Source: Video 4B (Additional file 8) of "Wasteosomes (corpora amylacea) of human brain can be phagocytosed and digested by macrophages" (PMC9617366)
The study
The authors purify wasteosomes (corpora amylacea, polyglucosan bodies of the human brain) from post-mortem human cerebrospinal fluid, add them to cultured macrophages derived from the human THP-1 cell line, and examine how the two interact.

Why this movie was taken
It belongs to a set in which wasteosomes were stained by the periodic acid-Schiff (PAS) method, so the red signal reports their carbohydrate; other sets used a bound lectin or a protein dye. Macrophages were loaded with the vital tracer CFDA-SE (green). Live confocal imaging at 37 °C, 40x oil objective; bright-field was also recorded. Single panel. The methods give about 2 min per imaging cycle; the printed clock runs from 0 to 1216 min. No scale bar is visible. The frames carry no stain label, so the identification rests on the file number and caption.

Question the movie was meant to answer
How do macrophages behave around a PAS-stained wasteosome over many hours, and does the position, shape or distribution of the red signal change?

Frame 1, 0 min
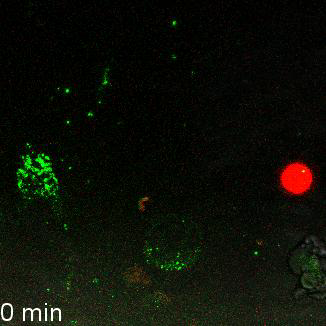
The system pairs human THP-1-derived macrophages with a wasteosome, a polyglucosan body that brain cells, mainly astrocytes, build from polymerised glucose and waste products. Wasteosomes can reach the cerebrospinal fluid, and phagocytes are thought to clear them after it drains. A macrophage normally binds such a target through surface receptors, pushes actin-driven membrane around it, and degrades it in phagolysosomes. This target is demanding: it is nearly as wide as a macrophage body, and its packed glucan probably resists rapid digestion. The experiment asks whether macrophages find, hold, engulf or break it up, with PAS staining tracking its carbohydrate.

At the start the wasteosome is free and intact. Its PAS signal forms one compact, smooth-edged sphere with no tracer-labelled cell touching it, though saturation would hide internal structure, and unlabelled membrane could escape notice. One macrophage, far from it, carries dense CFDA-SE puncta, and a second, nearer one is fainter, with puncta gathered along one margin. The tracer is therefore concentrated in granules, probably vesicles or other organelles, and outlines the cells poorly. The closest neighbour is a lobed, weakly labelled cell or cluster, possibly unhealthy. Faint PAS-channel patches elsewhere may be debris, so scattered signal later need not come from this wasteosome.

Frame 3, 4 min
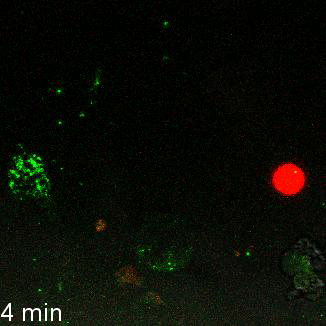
Over these 4 min the wasteosome stays unengaged. It keeps its width and smooth edge, and no tracer-labelled cell comes nearer to it. Its leftward shift is matched by the macrophages and scattered puncta, so the field drifted and no cell pulled it. A small bright spot in its outline shifts with all the rest, but it could be tracer-positive debris on the substrate beneath, so it cannot tell us whether the wasteosome rolls. The body is probably resting on, or lightly stuck to, the substrate, although contact with unlabelled membrane remains possible.

Two of the faint PAS-channel flecks do move well beyond the drift, in roughly the same direction, and one also changes shape. They are probably loose debris in the medium, though transport by a poorly labelled cell could also explain this. This supports not treating them as fragments of the wasteosome.

The dense macrophage keeps its granules clustered. The fainter macrophage's granules dim and look rearranged, and the lobed cell's outlines blur, which could be organelle movement or a slight focus change.

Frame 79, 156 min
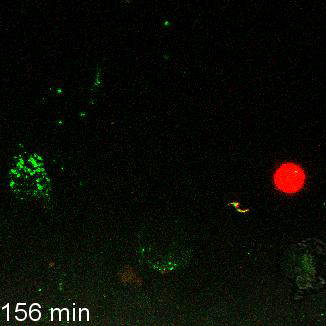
The wasteosome goes about two and a half hours without visible engagement by a cell. It keeps its place, width and smooth edge, so nothing has detectably pushed or eroded it; rolling in place could not be seen on such a uniform sphere. Engulfment needs membrane contact, and no tracer-labelled cell has moved toward it, so any attracting cue it releases is too weak to draw these cells over this time.

The macrophages are strikingly static. The dense one keeps nearly the same granule pattern, and the fainter one keeps its crescent of puncta. Vesicles in active macrophages usually move within minutes, so these cells may be quiescent or damaged, or the tracer may mark immobile structures. The crescent's persistence makes focus change the likelier cause of the rearrangement suggested earlier.

Debris, not a cell, makes the only contact. A bright, wavy strand with signal in both channels appears beside the sphere on its outer side at 132 min, lies against or over its margin until about 148 min while changing shape, then slips past and drifts on. The sphere neither moves nor loses visible material, so the strand came from elsewhere, is not a shed fragment, and stuck only briefly if at all.

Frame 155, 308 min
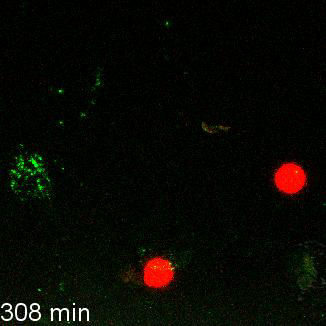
A second wasteosome reaches the fainter macrophage, so the first overlap between cell and target comes from the target moving, not the cell. It enters between 208 and 216 min and approaches in bursts. It slips back by about a third of its diameter, races roughly three diameters in the 12 min to 240 min, hovers for about 20 min, then advances some two more diameters in jumps, several of them partly reversed. By about 300–304 min it overlaps the macrophage's crescent of puncta, which has stayed in place.

The first wasteosome stays still throughout, so this is not stage drift. A protrusion reeling the body in by actomyosin retraction should give smoother, one-way travel. Stop-and-go movement with reversals fits better with a loosely settled body rolled by local flow, in the same general direction as the debris strands have drifted. Being carried or tugged by an unlabelled cell remains possible.

Puncta overlying the sphere show overlap in projection, not engulfment. The newcomer remains compact, with no visible carbohydrate loss. The original strand's disappearance supports drifting debris.

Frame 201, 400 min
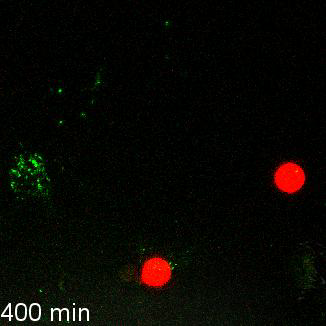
The second wasteosome has stopped at the fainter macrophage and stays there for about 90 min. It had been travelling steadily, so arrest at the cell suggests adhesion, probably receptors or membrane gripping its surface, although simply coming to rest against the cell would look similar. Its outline alternates between round and slightly tapered before becoming rounder. That fits small rocking or rotation of an irregular body better than erosion, since its width and PAS signal hold.

Engulfment is not evident: the macrophage's puncta neither surround the body nor spread along it. Fewer overlie it at the end, but the whole tracer signal is weaker then, and the body has shifted slightly off the puncta at one margin, so this need not mean internalisation. Unlabelled membrane could still be wrapping it.

A drifting two-channel strand passes beside the dense macrophage and is not retained, while that cell's granules and the first wasteosome remain essentially unchanged.

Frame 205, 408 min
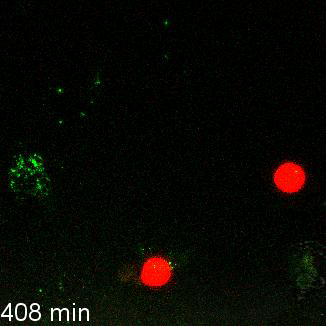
The second wasteosome remains at the fainter macrophage without visible engulfment or breakdown. Over these 8 min it holds its position, and its width and PAS signal at the end match those at the start. The first wasteosome is also unchanged, with no labelled cell beside it.

Midway, tracer puncta brighten in both macrophages while both wasteosomes narrow together, then everything reverts. A brief focus shift explains this better than biology, probably to a plane nearer the substrate, where flat adherent cells hold their granules and the spheres are cut below their widest point. If so, the second wasteosome rests on or against the macrophage's granule-rich margin, with faint cytoplasm extending beyond it on one side. That fits attachment, but cannot exclude an unlabelled phagocytic cup.

The puncta over the sphere reappear in that plane, so their apparent loss by 400 min was largely focal, not granule movement or internalisation. The lobed cell fades there, so it probably sits higher, perhaps rounded or loosely attached.

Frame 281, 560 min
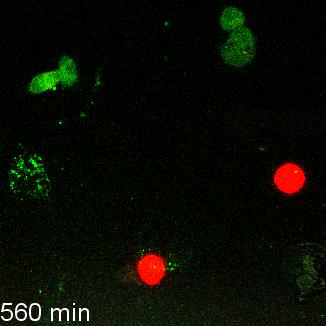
Motile macrophages now enter the scene, and no labelled cell had moved like this before. By 512 min one cell has appeared from each of two sides. Each soon shows a second lobe, either a partner cell or the cell's own front; the lobes on the left reshape between elongated and folded, as in amoeboid crawling. That cell or pair advances just over one wasteosome diameter in 24 min, then slows. The other comes nearer the first wasteosome at roughly half that speed, too little to show attraction.

CFDA-SE fills these cells evenly, as expected when esterases trap the dye in intact cytoplasm. Against them, the unmoving punctate cells look more like dying cells or adherent remnants.

A punctum that had stayed still shifts once the left macrophage reaches it, while nearby puncta do not, suggesting that the cell pulled it or picked it up.

The second wasteosome is only loosely held. Over these two and a half hours it wobbles several times more than the first, which scarcely moves, and by 552 min it swings nearly half a diameter away from its usual place, then snaps back past it within 4 min. The puncta it overlies do not follow, so it slides over them, perhaps tethered or nudged by flow, and is not anchored to them. The first remains intact and untouched by labelled cells.

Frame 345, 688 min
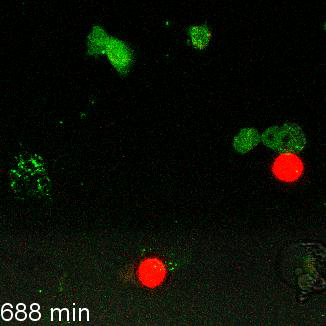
A motile macrophage reaches the first wasteosome, which had stayed put for more than eleven hours, and probably binds and pulls it. The right-hand cells crawl nearly three wasteosome diameters by 648 min, then turn toward the sphere, and the smaller, brighter one separates from the larger two-lobed one by about 684–688 min. The sphere does not stir until 684 min. In the next 4 min, as labelled cytoplasm first meets it, it shifts about a third of its diameter toward the cell. A cell merely bumping it should push it away; abrupt movement toward the cell better fits receptor adhesion and actomyosin retraction, although unlabelled membrane could have made first contact. The turn hints at short-range sensing, but one path cannot prove it. The small bright spot seen in its outline stays in place as the sphere moves over it, so it lies on the substrate and reports no rotation.

This is contact, not engulfment: labelled cytoplasm borders one side only, and the PAS-stained body keeps its size and compactness.

The left macrophage carries its punctum along, supporting adhesion or uptake, and a nearby streak vanishes as it passes. Another macrophage enters quickly, with some PAS-channel signal of unknown origin. The second wasteosome remains at its static punctate neighbour, and since about 556 min it has stopped wobbling, as if it has settled or become more firmly attached.

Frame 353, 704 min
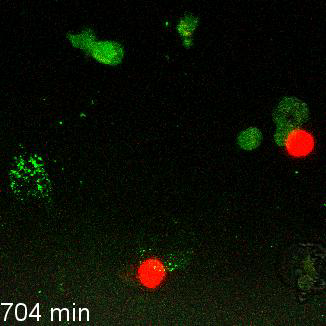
A macrophage is now moving the first wasteosome as cargo, which strengthens the case for adhesion. The sphere travels nearly one diameter in 16 min, faster in the first half, while the contacting cell's larger lobe shifts a similar distance in roughly the same direction. The second wasteosome and substrate puncta stay put, ruling out drift. A firm receptor-based grip and actomyosin traction would explain this towing, though unlabelled membrane could also help.

The smaller lobe now borders the sphere too, seating it in the notch between the lobes. This widens the contact to about a quarter of the circumference, but the far side still lacks labelled cytoplasm, so engulfment is not shown. The sphere stays compact, and its slight narrowing is too small to show digestion. The rounded cell that separated earlier stays behind.

Elsewhere, the left macrophage elongates, while the upper macrophage extends a small lobe or tail and its PAS-channel signal becomes more concentrated, origin still unknown.

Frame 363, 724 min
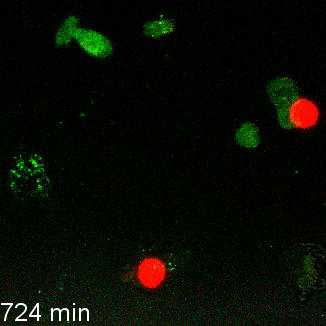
The contacting macrophage keeps towing the first wasteosome. It travels about one more diameter in 20 min without stalling, while the second wasteosome and the substrate puncta stay put, so the grip survives continued crawling. The larger lobe leads on a slightly different heading, and the sphere shifts from the notch toward the complex's flank. The attachment therefore probably pivots or slides instead of being locked.

A dye-poor zone between the lobes gives way to labelled cytoplasm by 720 min, making the contact more continuous, perhaps as the cell presses against the sphere. Its far side remains bare of labelled cytoplasm and its width holds, so this still looks like adhesion and transport without visible engulfment or digestion.

The upper macrophage retracts its tail and crawls about one cell length, and its PAS-channel signal breaks into scattered points, which suits small vesicles or adherent debris. It comes up against a punctum in its path, but the punctum keeps its place on the substrate, so no uptake is shown. Faint PAS-channel haze beside the second wasteosome fluctuates, so it does not show shedding.

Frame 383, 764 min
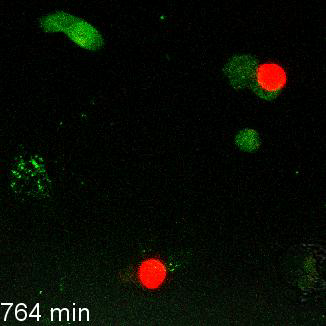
The macrophage hauling the first wasteosome now turns with it. The sphere travels about 1.7 diameters in 40 min, faster in the second half, while the second wasteosome and substrate puncta stay put, so this bulky cargo does not stall migration. As the heading swings, the larger lobe leads, the smaller one swings behind and beneath the sphere, and all three rotate in roughly the same direction. This favours a firm grip, probably receptors coupled to cortical actin, over the free sliding I considered earlier, though some pivoting remains.

Labelled cytoplasm now borders the sphere's inner and trailing sides, a little over a third of its circumference, which could be early wrapping or simply overlap with the repositioned lobe. The outer side stays bare and the PAS-stained body keeps its size, so engulfment is not shown. The rounded third cell does not follow.

The left macrophage extends a lobe forward, then shortens and thickens as in contractile crawling. The upper macrophage leaves, and the punctum it had met stays behind on the substrate.

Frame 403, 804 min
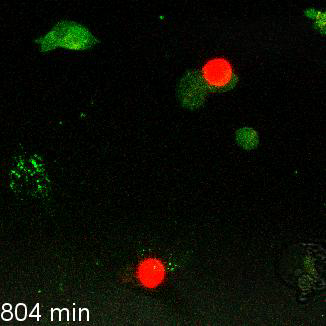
The macrophage complex keeps hauling the first wasteosome without stalling, about 1.8 diameters in 40 min along a curved path, while the second wasteosome, the rounded third cell and the substrate puncta stay put. The larger lobe leads and swings to a new heading, and the smaller one stays pressed against the sphere at the rear. The bare side turns with them, so the same part of the complex keeps hold.

Around 784–800 min labelled cytoplasm runs continuously between the lobes. My "pair" may therefore be one polarised cell with a leading body and contractile rear, carrying its cargo at the waist. In other migrating leukocytes, retrograde actin flow often moves bound particles rearward. Slight overlap at the sphere's margin permits a shallow cup, but its opposite side stays bare and its width holds, so neither engulfment nor digestion is shown.

The left pair reshapes and reorients with little net travel, so its protrusions are exploratory. A macrophage with PAS-channel spots, possibly the earlier one, re-enters and crawls along the edge.

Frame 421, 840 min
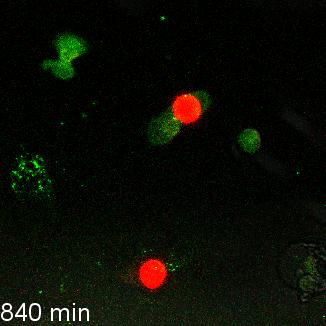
The macrophage's labelled cytoplasm now appears to close around the first wasteosome. Until about 812 min one arc of the sphere's rim carried no tracer above background. From about 816–824 min a thin tracer band runs just inside the PAS outline almost all the way round, including flanks with no label outside them, and leaves a dark centre. The second, uncarried wasteosome shows no such band. This fits a deep cup or sleeve of cytoplasm joining the two lobes, as phagocytosis would produce, and it favours one cell over two gripping from opposite ends. Cytoplasm lying under a light-absorbing sphere could look similar, so full internalisation is not shown.

Transport does not pause meanwhile. The sphere moves about 1.6 diameters in 36 min at a steady pace, while the second wasteosome and the substrate puncta show only slight drift. The larger lobe leads and the smaller one swings from beside the sphere to directly behind it; the bridge along one flank thins and draws inside the sphere's outline from about 816 min. The PAS-stained body stays compact, so no breakdown is evident.

The left macrophage rounds into one body by 816 min, then forms a two-lobed hourglass between 832 and 840 min. Rapid contraction and protrusion fit better than division, so it is probably one cell. The macrophage with PAS-channel spots leaves.

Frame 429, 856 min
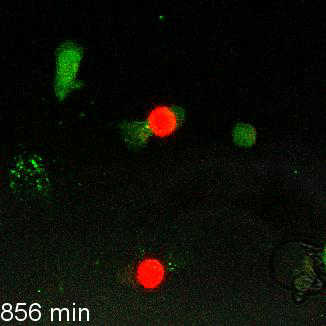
The macrophage complex keeps hauling the first wasteosome as it reshapes its front. Net of slight drift, the sphere travels about 0.9 diameter in 16 min, slowing only slightly. The leading lobe broadens into a fainter, ragged fan joined to the sphere by a narrow neck, and its heading swings. A front flattening into a lamellipodium would look like this, although a focus shift could also dim it. The smaller lobe stays directly behind, and the neck suggests tension between front and load.

The thin tracer band inside the sphere's outline still runs round most of it, with one or two weak stretches on the flanks. The two lobes are therefore probably linked around the cargo, as in a deep, incompletely closed cup. The PAS signal stays compact, so breakdown is not visible.

The left hourglass loses its waist and becomes one tapered body, extending a side projection and advancing mainly at its narrow end. This supports a single contractile cell and argues against division.

After 848 min a labelled cell enters beside the weakly labelled ruffled body at the field's edge, which shifts away slightly, perhaps pushed. The second wasteosome remains at its punctate neighbour.

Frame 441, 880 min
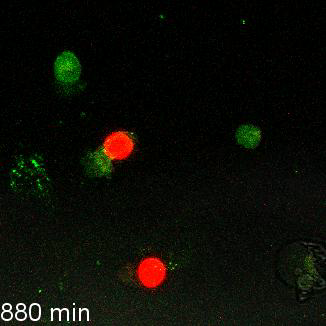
The macrophage complex keeps hauling the first wasteosome, and faster: about 1.7 diameters in 24 min, steady after a slow first step, while the second wasteosome barely shifts. The leading lobe swings to a new heading, briefly stretching into a tapered point around 872 min before shortening and broadening again, and the sphere's path bends after it. That order supports front-led traction passed through the junction to the load.

The rear lobe meanwhile dwindles to a thin rim against the sphere's far side, continuous with the tracer band inside the sphere's outline, which has a gap on one flank. The rear is probably being drawn in and thinned around the cargo, as when a cup tightens, although slipping beneath the sphere would look similar.

PAS-channel signal now also shows within the leading lobe, strongest next to the sphere, around 872–880 min; the sphere's sides free of outside cytoplasm lack it. This could be carbohydrate taken into the cell or part of the body seen through it. The sphere stays compact, so breakdown is not established.

The left macrophage withdraws its side projection and narrow tip, then rounds into an oval with a faint skirt at its former leading end, probably a flattened lamella. A dye-poor zone inside it, clearest at 864–876 min, could be nucleus or vacuole. The newcomer beside the ruffled body leaves by 864 min.

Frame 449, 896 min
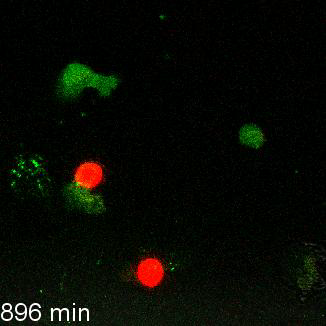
The macrophage hauling the first wasteosome turns sharply and now trails its cargo at the rear. The sphere travels about 1.5 diameters in 16 min, slightly faster in the second half, while the second wasteosome and the dense macrophage's puncta barely shift. The leading lobe first heads toward that dense cell, then veers past it after 888 min, elongating sideways. The sphere's path bends with it, again suggesting front-led traction through a firm attachment that can pivot.

The far-side rim no longer projects beyond the sphere by 888 min, but tracer remains inside the sphere's outline there and round most of the body, fainter by 896 min and with a gap on one flank. The rear of the cell has probably been drawn tightly round the cargo, not simply retracted from it. This fits a thin phagocytic cup, although cytoplasm beneath the sphere is hard to exclude. Both wasteosomes narrow together, so focus explains most of this better than digestion.

The left macrophage's faint skirt fills with tracer by 888 min. By 896 min the cell has extended a broad, necked side lobe, probably by actin-driven protrusion with cytoplasm flowing in. The lobe does not point at the wasteosome, so it probably explores rather than pursues.

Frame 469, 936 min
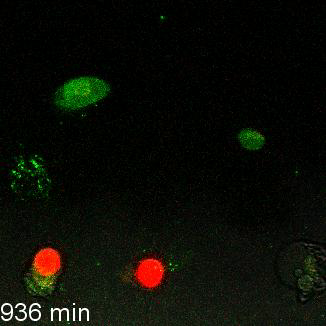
The macrophage keeps pulling the first wasteosome behind it, about 3.4 diameters in 40 min at a nearly constant pace, while the second wasteosome and the dense macrophage's puncta stay put. Its front meanwhile narrows, tapers by 912 min, spreads into two prongs around 916–920 min, then consolidates into a short, ruffled body. Cycles of protrusion and contraction support a durable, probably actin-linked attachment.

Cytoplasm now surrounds the sphere more completely. Between about 908 and 920 min the tracer band inside its outline has no bare sector, though it is thin away from the cell body, and tracer over its centre rises, while the second wasteosome shows neither change. A closing phagocytic cup fits best, without proving the body is sealed inside.

PAS-channel signal also builds up in the cell next to the sphere. Just beyond the sphere's edge it roughly doubles on the cell side and fades with distance, whereas the opposite side stays near background. The left macrophage shows no rise, and bright-field texture does not account for it. The likeliest reading is carbohydrate drawn from the wasteosome into the cell, by erosion or partial uptake, but out-of-focus signal from a partly covered sphere remains possible.

The left macrophage withdraws its side lobe by about 920 min and becomes a smooth oval, so that protrusion was transient. Bright-field contrast reveals a broad, rounded outline around the ruffled edge body, which is probably a swollen, tracer-poor dying cell.

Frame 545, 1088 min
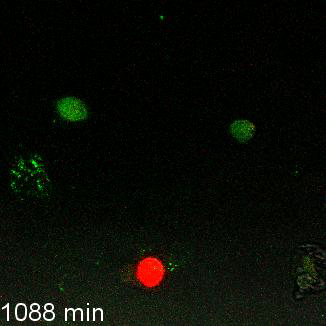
The macrophage hauls the first wasteosome out of the field, so transport continues without any sign of stalling or release. By 960 min only the sphere's edge remains visible, implying nearly three diameters of travel in 24 min toward the side where the macrophage was leading, probably somewhat faster than before. While the cell can still be seen, at about 940–948 min, PAS-channel signal remains strong in its cytoplasm beside the sphere. No PAS-stained trail stays on the path, so any carbohydrate removed is more likely kept by the cell than left on the substrate. Later engulfment, digestion or release cannot be followed here.

The second wasteosome, about 13 h after reaching its punctate neighbour, keeps its place, width and compact PAS signal. Transport therefore seems to require a motile cell, and contact with inert remnants leaves the body intact.

The left macrophage contracts, stretches into a notched, two-lobed form by 1012 min, then rounds up smaller with little net travel. The right-hand rounded cell barely creeps. Neither approaches the remaining target.

The swollen outline around the edge body disappears between 960 and 984 min and stays gone. A large membrane bleb on a dying cell may have collapsed, although a focus change is possible.

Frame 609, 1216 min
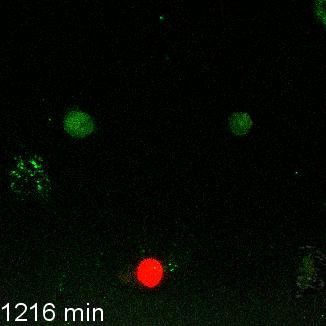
The left macrophage probes a dead-looking neighbour and then lets it go. It starts a faint protrusion by 1112 min and by 1128 min has stretched into a necked lobe reaching the dense punctate cell. By 1152 min cytoplasm has filled the lobe, whose end is notched at that cell's margin. The front then retracts, and a side lobe forms on the opposite flank by 1192 min and is withdrawn by 1216 min, leaving a round cell about half a diameter from its start. Actin-driven protrusion followed by cortical contraction would explain this cycle. The neighbour's puncta stay in place, so neither pulling nor uptake is evident.

The second wasteosome, about 15 h after reaching its punctate neighbour, remains compact. It narrows slightly in one direction only, more like rocking or focus than digestion. No motile macrophage touches it, including one that briefly enters at a distant corner. Across the movie, the clear macrophage action is adhesion to and transport of the first wasteosome, with its cytoplasm apparently wrapping most or all of the body and PAS-channel signal appearing in the carrier; complete internalisation and digestion are not demonstrated.

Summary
Macrophages can grip a target through surface receptors, pull it with actomyosin force and spread membrane around it before any digestion. Here a motile macrophage bound, transported and apparently wrapped one wasteosome, while poorly motile cells or remnants did nothing comparable. The first wasteosome sat free and intact for over eleven hours. A second entered after 208 min, approached in irregular bursts and came to rest against a punctate, probably dying macrophage by about 304 min. It wobbled there until about 556 min, then stayed fixed to the end. Evenly labelled, crawling macrophages appeared by 512 min. One cell, or a closely joined pair, met the first wasteosome between 684 and 688 min, and the sphere jumped toward it. The cell then towed it along a curved path. Tracer covered about a quarter of its rim at 704 min, half near 804 min, and nearly all from 816–824 min, with gaps later and again no bare sector at 908–920 min. PAS-channel signal meanwhile built up in the carrier, clearest from about 872 min. Only the sphere's edge remained in the field at 960 min. Another macrophage repeatedly extended and retracted lobes, reached a dead-looking neighbour around 1128–1152 min, and withdrew without visible uptake.

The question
Largely yes. A macrophage adheres to a PAS-stained wasteosome and carries it for more than four hours: compare 408 min (free) with 724 and 880 min (towed). The carbohydrate signal therefore changes position. Its distribution probably changes too. Between 872 and 948 min PAS-channel signal appears in the carrying cell beside the sphere, fading with distance, while the sphere's far side and the left macrophage show no such rise. This suggests erosion or partial uptake of carbohydrate. Shape changes are small. The carried body's outline area falls by about a fifth between contact and exit, against about a tenth for the uncarried one, but overlying cytoplasm, tilt and focus could contribute. In the companion PAS recording (Video 4A), a contacted wasteosome shrinks strongly as tracer surrounds it, so erosion is plausible. Saturation and a single optical plane leave complete internalisation unproven, and events after exit are unknown.

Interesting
1. Wrapping during transport. A thin tracer band spread round the sphere (704–920 min) without stopping migration. I am confident of the transport and of the band, less so that it is a phagocytic cup rather than cytoplasm beneath the sphere. Image membrane and actin reporters in three dimensions, inhibit Arp2/3 or myosin II, and compare beads of graded size.

2. PAS-channel signal in macrophages. The carrier gained it beside its cargo (872–948 min), whereas another macrophage already carried spots with no observed wasteosome contact (724 min). The first probably reflects transferred carbohydrate; the second could be material acquired outside the field, free stain or autofluorescence. Use stain-only and wasteosome-free controls, spectral imaging, a lysosome marker and covalently labelled wasteosomes.

3. The second wasteosome's approach and settling (about 212–304 min, then fixed after 556 min). Bursts, reversals and a late half-diameter swing suggest flow and loose tethering before firmer attachment, but an unlabelled cell could have moved it. Add a membrane dye and inert tracer beads, and test binding to live, dying and fixed macrophages.

